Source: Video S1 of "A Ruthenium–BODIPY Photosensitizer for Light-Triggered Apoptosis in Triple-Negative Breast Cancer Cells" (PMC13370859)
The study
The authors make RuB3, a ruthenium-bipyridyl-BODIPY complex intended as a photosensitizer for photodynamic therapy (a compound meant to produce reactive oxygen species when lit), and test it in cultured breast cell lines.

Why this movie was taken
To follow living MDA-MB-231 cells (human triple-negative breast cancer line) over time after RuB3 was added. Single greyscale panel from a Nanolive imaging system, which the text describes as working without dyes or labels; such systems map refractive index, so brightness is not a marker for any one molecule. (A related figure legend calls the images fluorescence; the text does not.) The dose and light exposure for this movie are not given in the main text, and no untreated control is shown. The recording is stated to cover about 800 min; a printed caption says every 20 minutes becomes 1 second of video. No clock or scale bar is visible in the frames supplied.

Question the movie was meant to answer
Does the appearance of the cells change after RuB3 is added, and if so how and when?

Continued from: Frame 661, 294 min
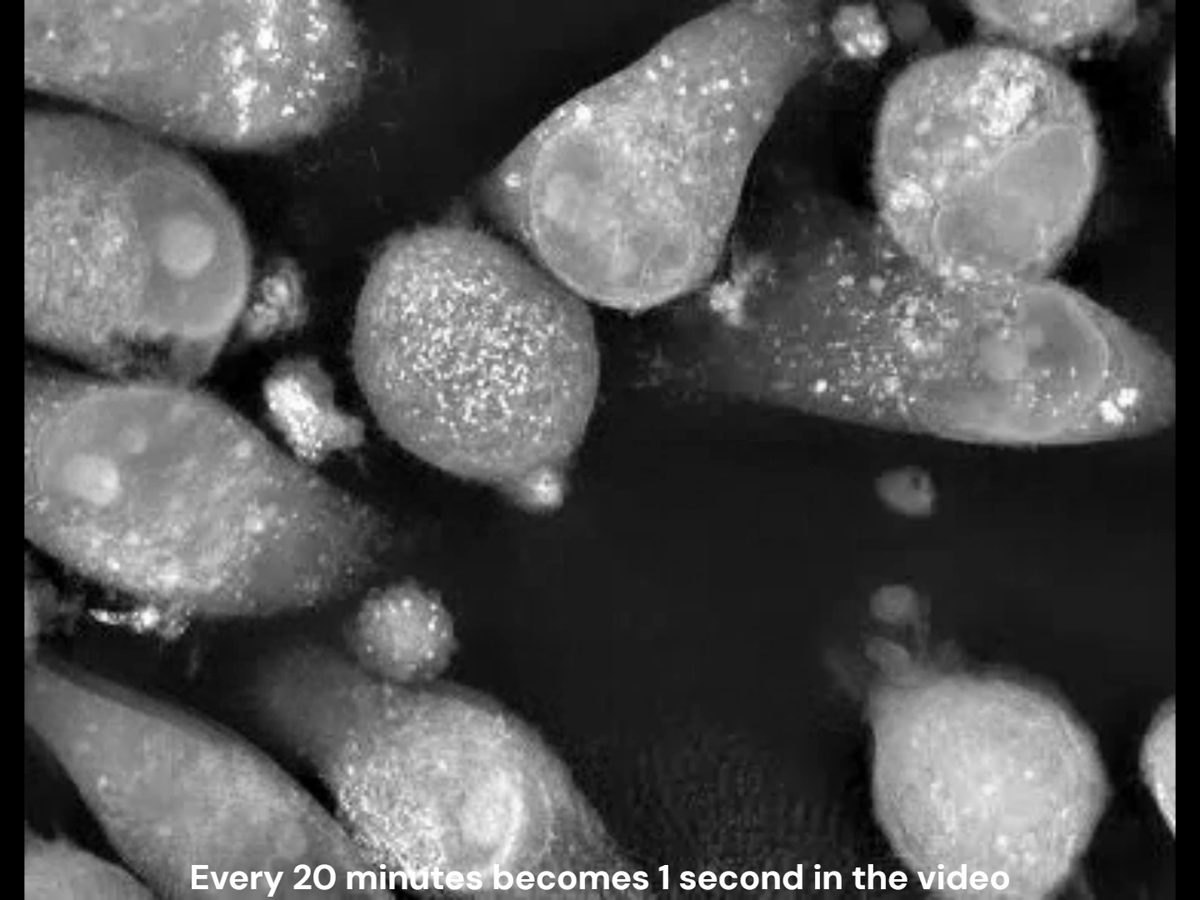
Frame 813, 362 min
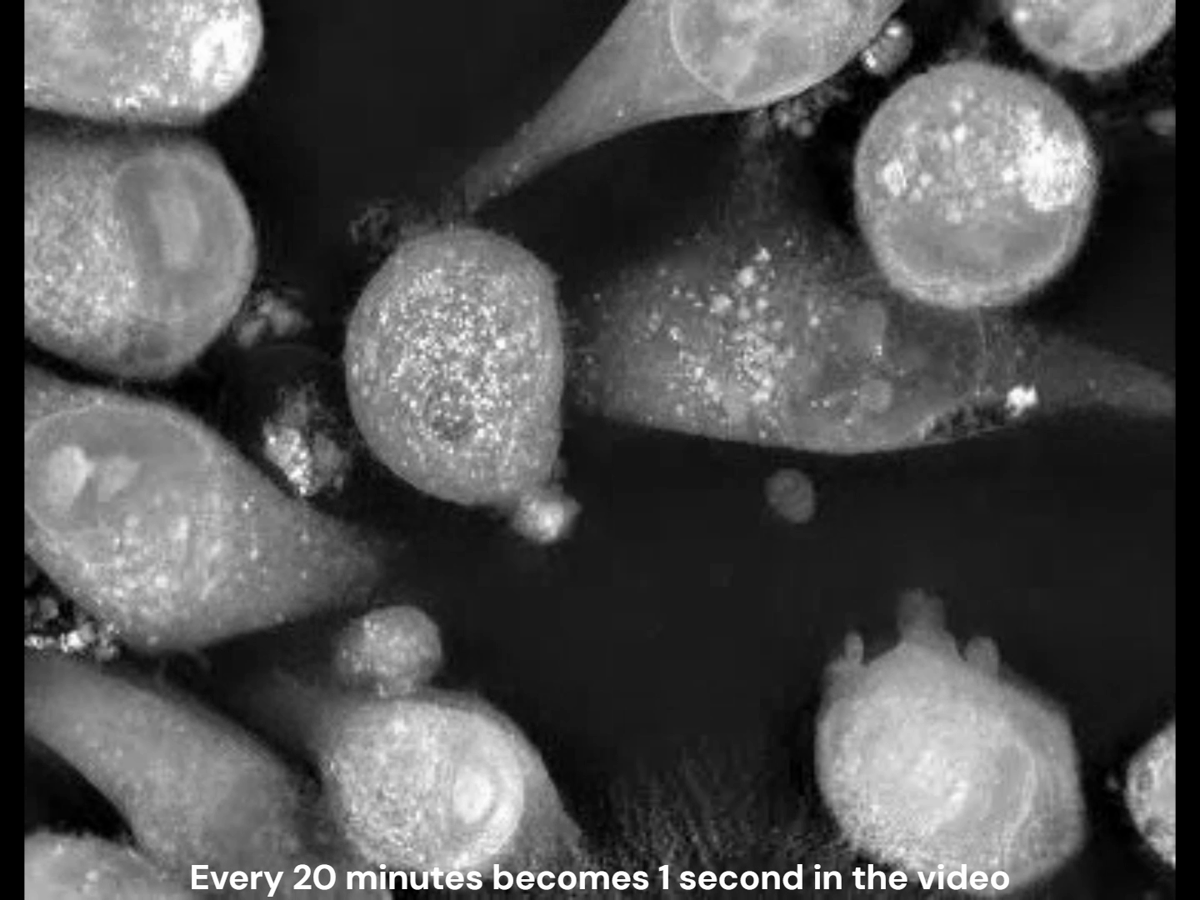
The migrating cell leaves the central granular cell behind a stretching tail. The pointed shoulder I read as a losing front proves to be a rear anchor: from 305 to 362 min it draws out into a long taper ending near the granular cell, while the nucleus moves the other way, intact. The front probably pulls against an adhesion that myosin has not yet released. The lobed material stays beside the cell, so it is probably tethered.

The flat incoming cell fills the vacated space, broadening against the granular cell, whose facing flank flattens by about 339 min. Its rear thins to a tail, and by 351–362 a faint second protrusion turns into the opening, probably actin-driven.

Watery compartments now appear in both touching cells. A low-index clearing, faint earlier, is distinct in the granular cell by about 354 min, and a row of tiny vacuoles lines the flat cell's rear margin from 351. Swollen endosomes or lysosomes, or macropinosomes, could produce these.

The dense blebbing cell keeps finger-like blebs and briefly balloons a smooth one about half its own width, as at 341 min, gone in the next image. That fits a bleb cycle of one to three minutes in other cells [PMC4632591]. No cell visibly lyses.

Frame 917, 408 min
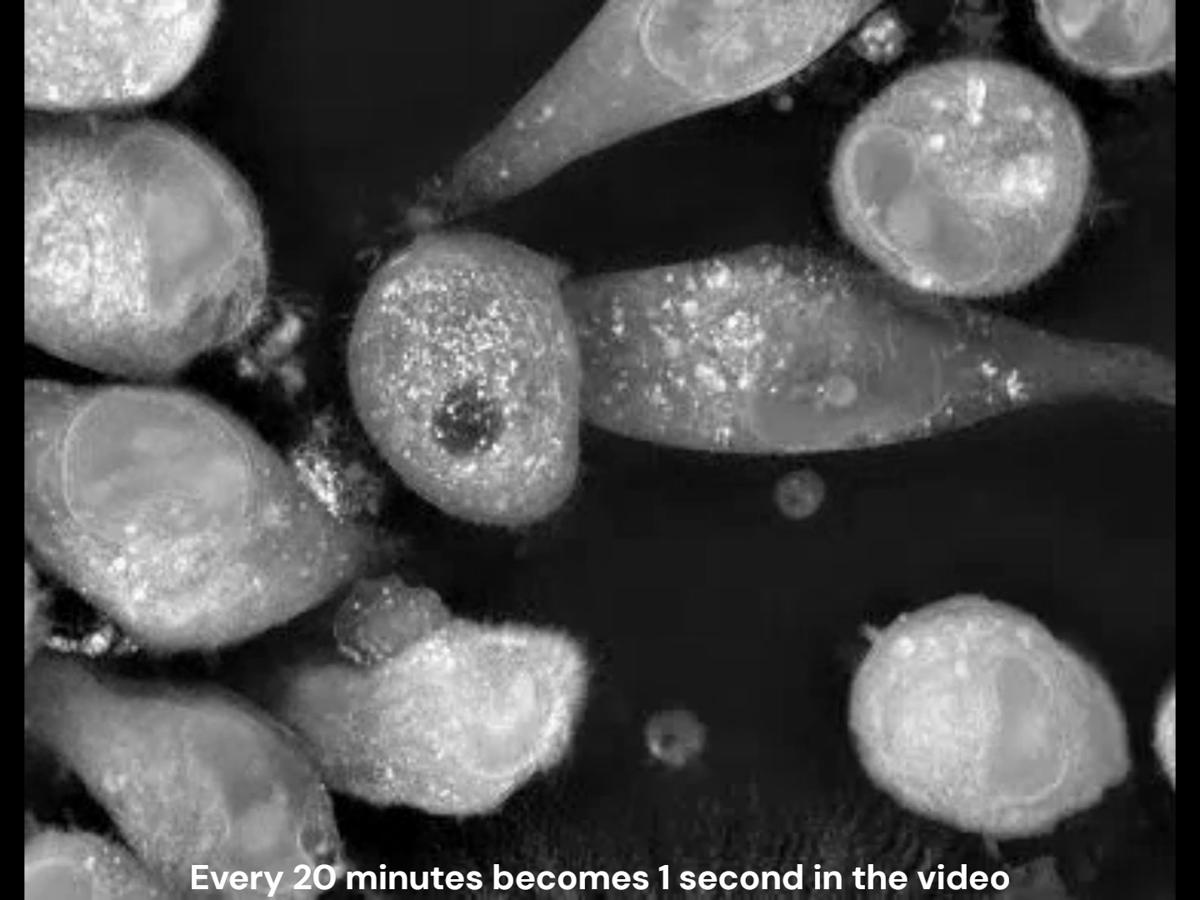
The cells shift between protrusion and retraction without dying. The lower cell carrying the vesicle-filled sphere draws in its spread skirt by 369 min, rounds up, then from 400 pushes an angular corner into the gap. Its nucleus lies at that end, leaving a paler lobe behind; actomyosin contraction followed by repolarisation is likely. The attached sphere flattens and pales, probably a dying remnant.

The flat cell loses its faint second protrusion by about 400 min and narrows to a spindle; its nuclear outline returns, so any fading was not breakdown. The migrating cell stalls: its tail thickens while its nucleus slips back toward the persistent anchor.

The blebbing cell resorbs its fingers over 30–40 min, showing a smooth surface and clear nucleus by 408, so its cortex still repairs itself.

The granular cell's watery compartment grows steadily, widening from about an eighth to nearly a quarter of the cell's diameter between 374 and 408 min, with granules over or around it. Such smooth growth suggests a swelling vacuole. Endolysosomal stress from RuB3 could cause this, but so could macropinocytosis. The flat neighbour's tiny vacuoles instead fade by about 405. The spherical cell's intact, indented nucleus and nucleolus argue against mitotic rounding.

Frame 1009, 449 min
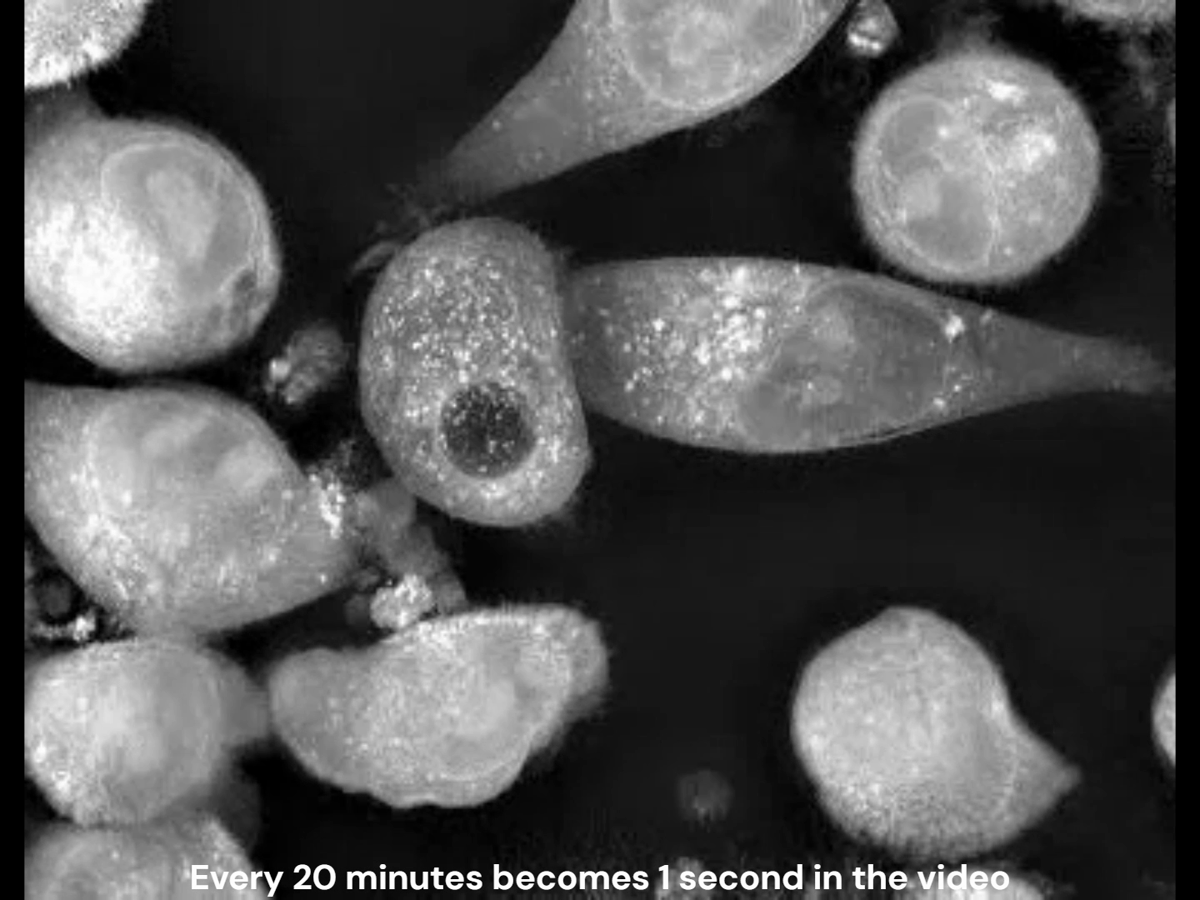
The central granular cell's clearing has become a large, sharply bounded compartment, enlarging gradually as granules collect around and over it. This strengthens my vacuole interpretation: endosomes or lysosomes probably fused or swelled with watery fluid, though macropinocytosis could also supply it. RuB3-induced endolysosomal stress remains unproven.

The two neighbouring lower cells disconnect. The one at the field's edge shortens gradually, then rounds abruptly between 442 and 449 min, leaving a pale lobe toward its neighbour; that neighbour's tapered end becomes blunt. Failed adhesions probably released tension built by actomyosin. The sphere beside them breaks into pale vesicles and a dense granular body, supporting a dying remnant, although cell blebs could contribute vesicles.

The isolated blebbing cell becomes irregular again and draws out a pointed corner by 449, so its smooth recovery was temporary. Both the flat cell and the spherical cell keep intact nuclei. Stress signs are spreading locally, but general lysis is still absent.

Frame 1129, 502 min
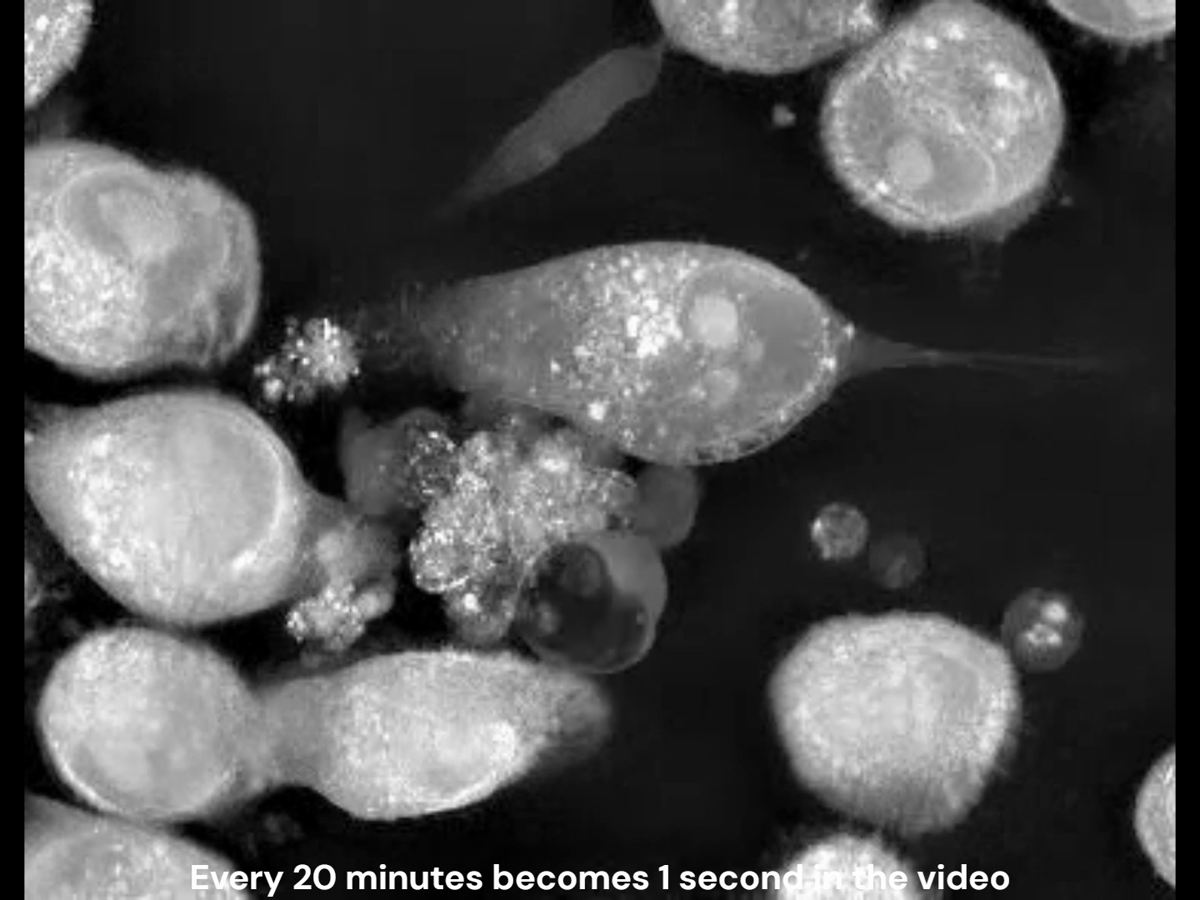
The vacuole-bearing granular cell dies, the first whole-cell collapse among the large cells followed here. It narrows by 465 min as its vacuole lengthens, and by the next image, 468, has become dense, granule-packed lobes thrown out with smooth blebs. A thin-walled watery compartment, probably the displaced vacuole, protrudes beside them. Shrinkage, loss of contact and violent blebbing mark apoptosis in other cells, whereas primary lytic deaths swell in place [PMC6994697], so an apoptosis-like contraction fits best; a death driven by vacuolation remains possible. The preceding swelling makes fatal endolysosomal stress more plausible, without proving that RuB3 caused it.

The migrating cell lets go first: between 458 and 461 min it recoils from its anchor beside that cell and rounds, leaving a blebbing tether and then a pale, granule-poor spindle, probably tail cytoplasm. Its nuclear outline is unclear afterwards, so mitotic rounding is possible, as is stress.

The flat neighbour remains motile: it advances into the vacated space by 476 min, and its opposite end thins to a thread by 502 while its nucleus and nucleoli stay distinct. Small vacuoles line it again from about 492, and others lie beside the left-hand cell's elongated nucleolus.

The isolated blebbing cell loses its corner and rounds up. A pale bridge joins the lower pair again, so their separation was not lasting.

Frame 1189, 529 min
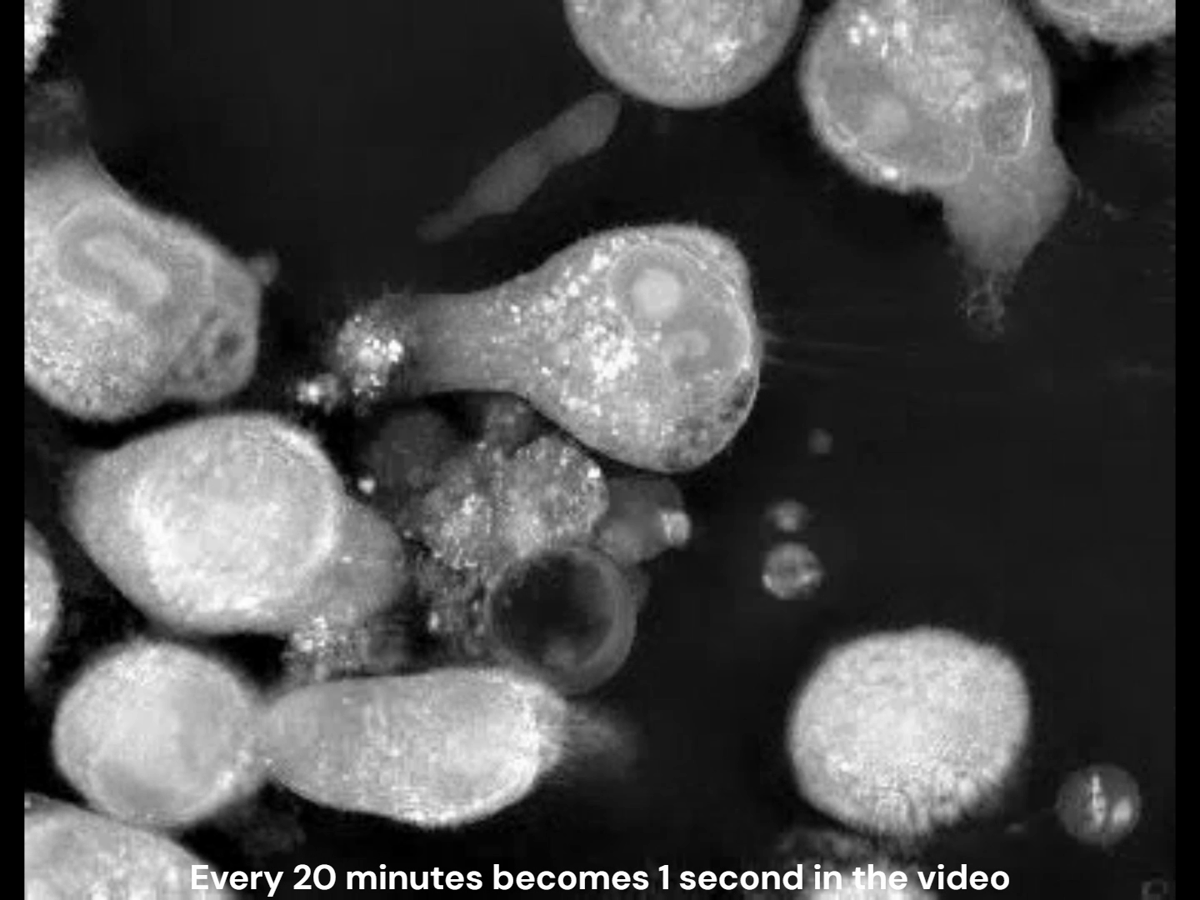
The dead cell breaks down further while its neighbours still contract and polarise. Its granule-packed lobes pale gradually through the interval and lose definition, probably as leaking membranes let dense contents out (secondary necrosis), though dispersal out of focus could contribute. The thin-walled compartment persists.

The flat cell loses its rear thread by 507 min and its nucleus-containing end rounds, leaving fine hairs that are probably retraction fibres. Myosin likely pulled the thread in, while the opposite end narrows to a neck. Small, low-index vacuoles remain beside its intact nucleus, enlarging as it rounds, and in the left-hand cell with the elongated nucleolus. Their presence in two living cells makes shared endolysosomal stress more plausible, but macropinocytosis remains possible.

A round upper cell breaks symmetry from about 508 min, pushing out a granule-poor protrusion tipped by ruffles or filopodia by 516, so rounding was not terminal. The cell beside the debris withdraws its pointed end and extends a pale lobe toward it; engulfment is not shown. The pale spindle beside the top cell is beaded at 525 min and smooth again by 529.

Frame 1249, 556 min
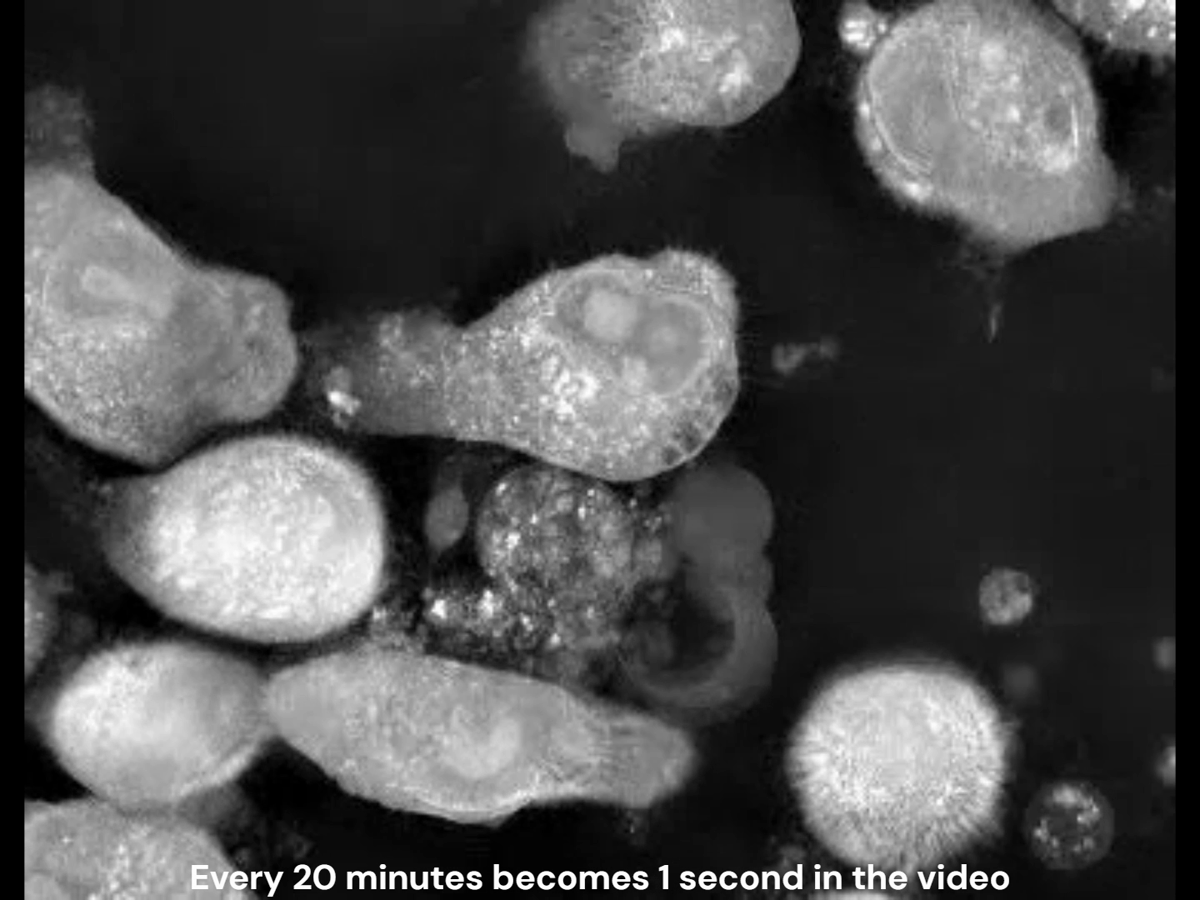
The dead cell's remains come apart further while the cells around it keep testing and withdrawing protrusions. Its lobes gather into a loose granular ball with scattered granules beside it, and a smooth, pale bleb swells until about 543 min. The thin-walled compartment stays whole: from about 552 the bleb and granules overlap its border and blur it, but a continuous outline remains, so at least one membrane still seals it inside an otherwise leaking cell.

The lower elongated cell extends a blunt, granule-poor front by 538 min and flattens enough to reveal its nucleus and nucleolus. The cell beside the debris instead withdraws its pale lobe by 551, so engulfment looks less likely. The upper cell's new protrusion also shrinks, leaving a trailing fibre.

The pale spindle beads again at 532–534 min, re-forms and is gone by 556, when the top cell spreads a hairy skirt there; it was probably a cytoplasmic tether that has been reabsorbed.

The left-hand cell's vacuoles are indistinct at 539 min but visible again at 548, so that fading was probably focal. The flat cell's persist too, which leaves shared endolysosomal stress possible.

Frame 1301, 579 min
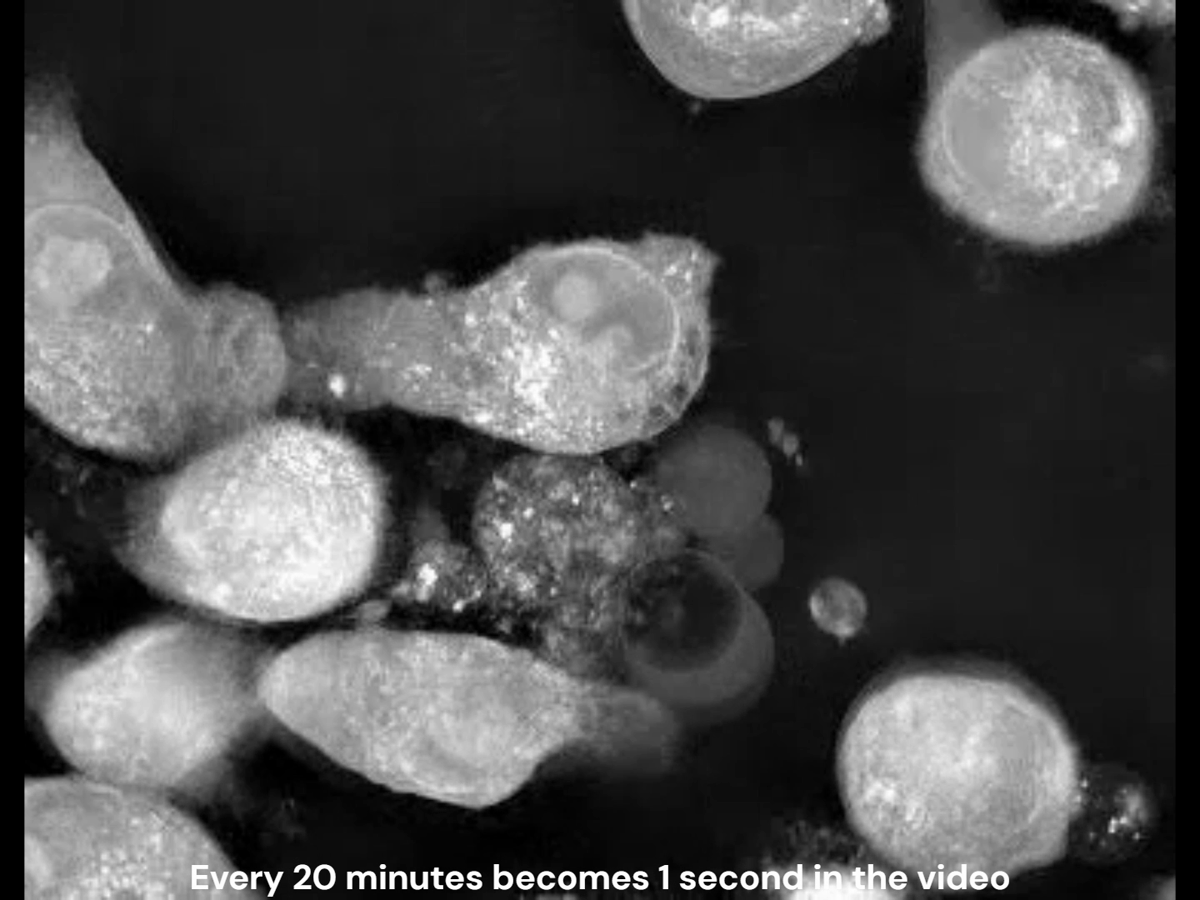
The rounded cells are shortening and resorbing protrusions without dying. The top cell pulls in its hairy skirt by 563 min, leaving a fan of fine threads visible at 567–571, probably retraction fibres still stuck to the substrate; its skirt was therefore brief spreading. The upper neighbour broadens its protrusion around 560–563, then loses it by 575 and shows a pale process on the opposite side by 579, so polarity may be reversing. Actomyosin contraction probably outpulls new adhesions in both.

The isolated, formerly blebbing cell loses most of its radial surface fringe between 560 and 571 min, perhaps as microvilli or membrane folds flatten, though focus could contribute. A vesicle-filled fragment comes to rest on its flank; uptake is not shown.

The dead cell's watery compartment keeps a complete border, clearer again by 572–579 as the overlapping material moves off. The flat cell's nucleus remains intact, its vacuoles persist, as do the left-hand cell's, and a small pointed ruffle grows beside the flat cell's nucleus from about 575.

